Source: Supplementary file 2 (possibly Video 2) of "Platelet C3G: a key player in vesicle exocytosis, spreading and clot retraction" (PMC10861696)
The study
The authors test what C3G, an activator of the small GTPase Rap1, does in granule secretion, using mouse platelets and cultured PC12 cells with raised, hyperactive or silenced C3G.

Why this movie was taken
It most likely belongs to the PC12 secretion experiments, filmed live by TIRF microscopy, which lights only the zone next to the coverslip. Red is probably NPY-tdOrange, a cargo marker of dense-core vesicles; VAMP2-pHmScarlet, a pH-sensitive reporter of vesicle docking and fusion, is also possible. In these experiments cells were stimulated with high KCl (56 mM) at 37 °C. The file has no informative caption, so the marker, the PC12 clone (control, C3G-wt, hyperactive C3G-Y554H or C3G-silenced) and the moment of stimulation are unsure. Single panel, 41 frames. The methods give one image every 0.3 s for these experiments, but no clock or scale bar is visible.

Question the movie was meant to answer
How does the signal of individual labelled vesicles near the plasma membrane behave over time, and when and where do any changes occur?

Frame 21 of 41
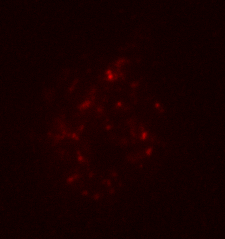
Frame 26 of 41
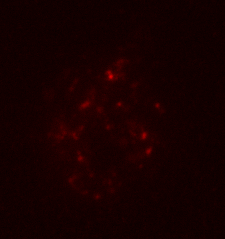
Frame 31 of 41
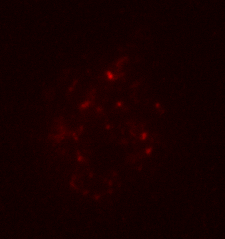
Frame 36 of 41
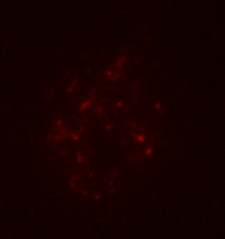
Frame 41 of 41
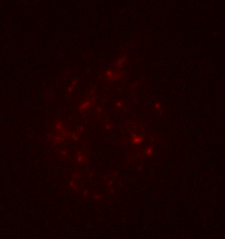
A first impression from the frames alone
A jittering, confined vesicle switches to a persistent inward run while keeping its signal. Seen: up to about frame 31 it shifts only slightly outward and back. From frames 31-33 it moves inward in nearly every later frame shown, without reversing, along the line of the faint strand on its inner side. It stays as bright as before or brighter while most spots fade. Inference: this looks like a change of state from caged or tethered to directed motion within the evanescent field, by a motor, a moving actin structure or a pull on a tubule. Sustained or rising brightness argues against simple retreat in depth. The earlier reading of confined motion does not cover this last phase.

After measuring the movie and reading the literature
A bright vesicle rests, then runs inward
In one cell, one bright elongated spot rested for about four seconds and then moved steadily inward for about three, getting somewhat brighter and ending with its long axis pointing a different way; similar short runs occur elsewhere in these movies, and the cause is untested.

Tests that failed or could not be run come first. Whether the spot truly swivels from end to end is not established: at frames 33-35 it is nearly round and one spot fits as well as two, and the brighter end flips between later frames. Turns of 60 degrees or more also occur in 56 of 204 elongated spots that do not run, against 7 of 12 that do, without being tied to run onset. Motor and track cannot be tested, because nothing else is labelled. Clones are unlabelled, so nothing can be said about C3G.

What is seen, in one event in one cell. A bright elongated spot near the right edge creeps about 3 px outward until frame 13, comes back, and rests from frame 19 to 32. It then runs inward 7.8 px in nine frames, with straightness 0.98 and an MSD exponent of 1.86 against 0.85 at rest. None of 20,000 resamples of its earlier steps reached this, with or without five-frame blocks. Change-point fits put the break at frame 31 or 32. Neighbours stay put, the old site empties and the new site was empty, so drift and a swap between fixed spots are excluded.

Corrections to the first reader. The early phase was not simple caging: its creep and return lie close to the line of the later run. The run crosses the strand, 54 against 149 degrees. Summed brightness rises by about half during the run, little of it from overlap, but stays below its start; peak brightness rises only about 10%, and a stationary neighbour also keeps its signal. The long axis points differently before and after, about 104 and 177 degrees.

Explanation. Pause followed by active transport is the best account, about 85% for this event. A granule pair or rod pulled by one end is possible, about 35%, but inferred.

Generality. The tracker found 15 straight runs in four movies. Five of the 15 followed a rest, and one of those five, this one, kept its peak brightness. By eye, runs look genuine in files 1 and 4, and the file 3 hit viewed was a fading spot.

Literature. The source paper measures brightness, area and counts, not movement. Mode-switching granules in TIRF are already described (PMC4195697), and turning cargo pairs and endosome rotation around pauses are known (PMC10645962; PMC11304332). What remains is one more example in a PC12 cell, real but ordinary in kind.

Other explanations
1. Larger excursion of the earlier motion: 0 of 20,000 in both nulls. Under 2%.
2. One fixed spot fading while another brightens: intermediate positions in every frame, old site empties, new site was empty; a mover plus a fixed lower lobe fits worse in every frame 33-41. Under 2%.
3. Drift: excluded by three neighbours. Under 1%.
4. Apparent turn from a shape change, out-of-plane tilt, strand overlap, or two unlinked vesicles passing or briefly merging, rather than continuous in-plane rotation. For: near-round at frames 33-35, where one spot fits best; the strand may bias frames 34-37. Against: elongated at both ends of the run, and in the doublet fit both lobes leave. About 50%; not separable here.
5. Pull by a retracting tubule (the strand) or moving actin. For: the strand's end meets the spot. Against: motion is across the strand, 54 against 149 deg. 10-15%, untested.
6. Brightness rise from approach to the coverslip: a 1.3-1.5-fold rise needs about 0.3-0.4 decay lengths (inference). Possible, about 60%; retreat in depth during the run is disfavoured.

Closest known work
Nearest: PMC4195697 (opened), TIRF of insulin granules in INS-1 cells: stationary, diffusive-like and directed modes, change-point detection of granules that switch mode, directed exponent above 1.5, microtubule-dependent runs about 1.2 um/s. Same: the switch and its exponent. Differs: cell type, higher speed, no axis change reported in passages read.
PMC10645962 (opened): bound dimeric cargos that pause, reverse and U-turn, front cargo towing rear. Similar to the possible pair; label-free, not granules in TIRF.
PMC11304332 (opened): endosome rotation in pauses and runs, attributed to motor exchange before movement resumes; nanorod-loaded endosomes.
PMC12937800 (opened): pause-and-run of Rab6A vesicles in TIRF.
PMC3349663 (opened): NPY-mCherry granules in chromaffin cells; free, caged and immobile states.
PMC3800816 (opened): review of actin-myosin granule transport.
Left as new: only one example in a PC12 cell, with an axis change at run onset that is not shown to be special.

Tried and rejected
Jitter, drift, saturation, duplicate frames and fixed-spot swap: tested and rejected. Motion along the strand: rejected by angle. Strand overlap as main cause of the rise: rejected (at most 362 of 4117). Motion blur as cause of elongation: rejected by arithmetic.
Came out against my own first reading: (a) lead exchange by the brighter lobe, dropped, because lobe order flips between frames; (b) the swivel as a mark of run onset, not supported. Turns of 60 deg or more were found in 7 of 12 elongated running tracks but also in 56 of 204 elongated slow tracks (main 3/15, file 1 14/72, file 3 19/63, file 4 20/54). The excess is suggestive only: each turn is the maximum anywhere in a track, not tied to run onset, and crowding and noise contribute.

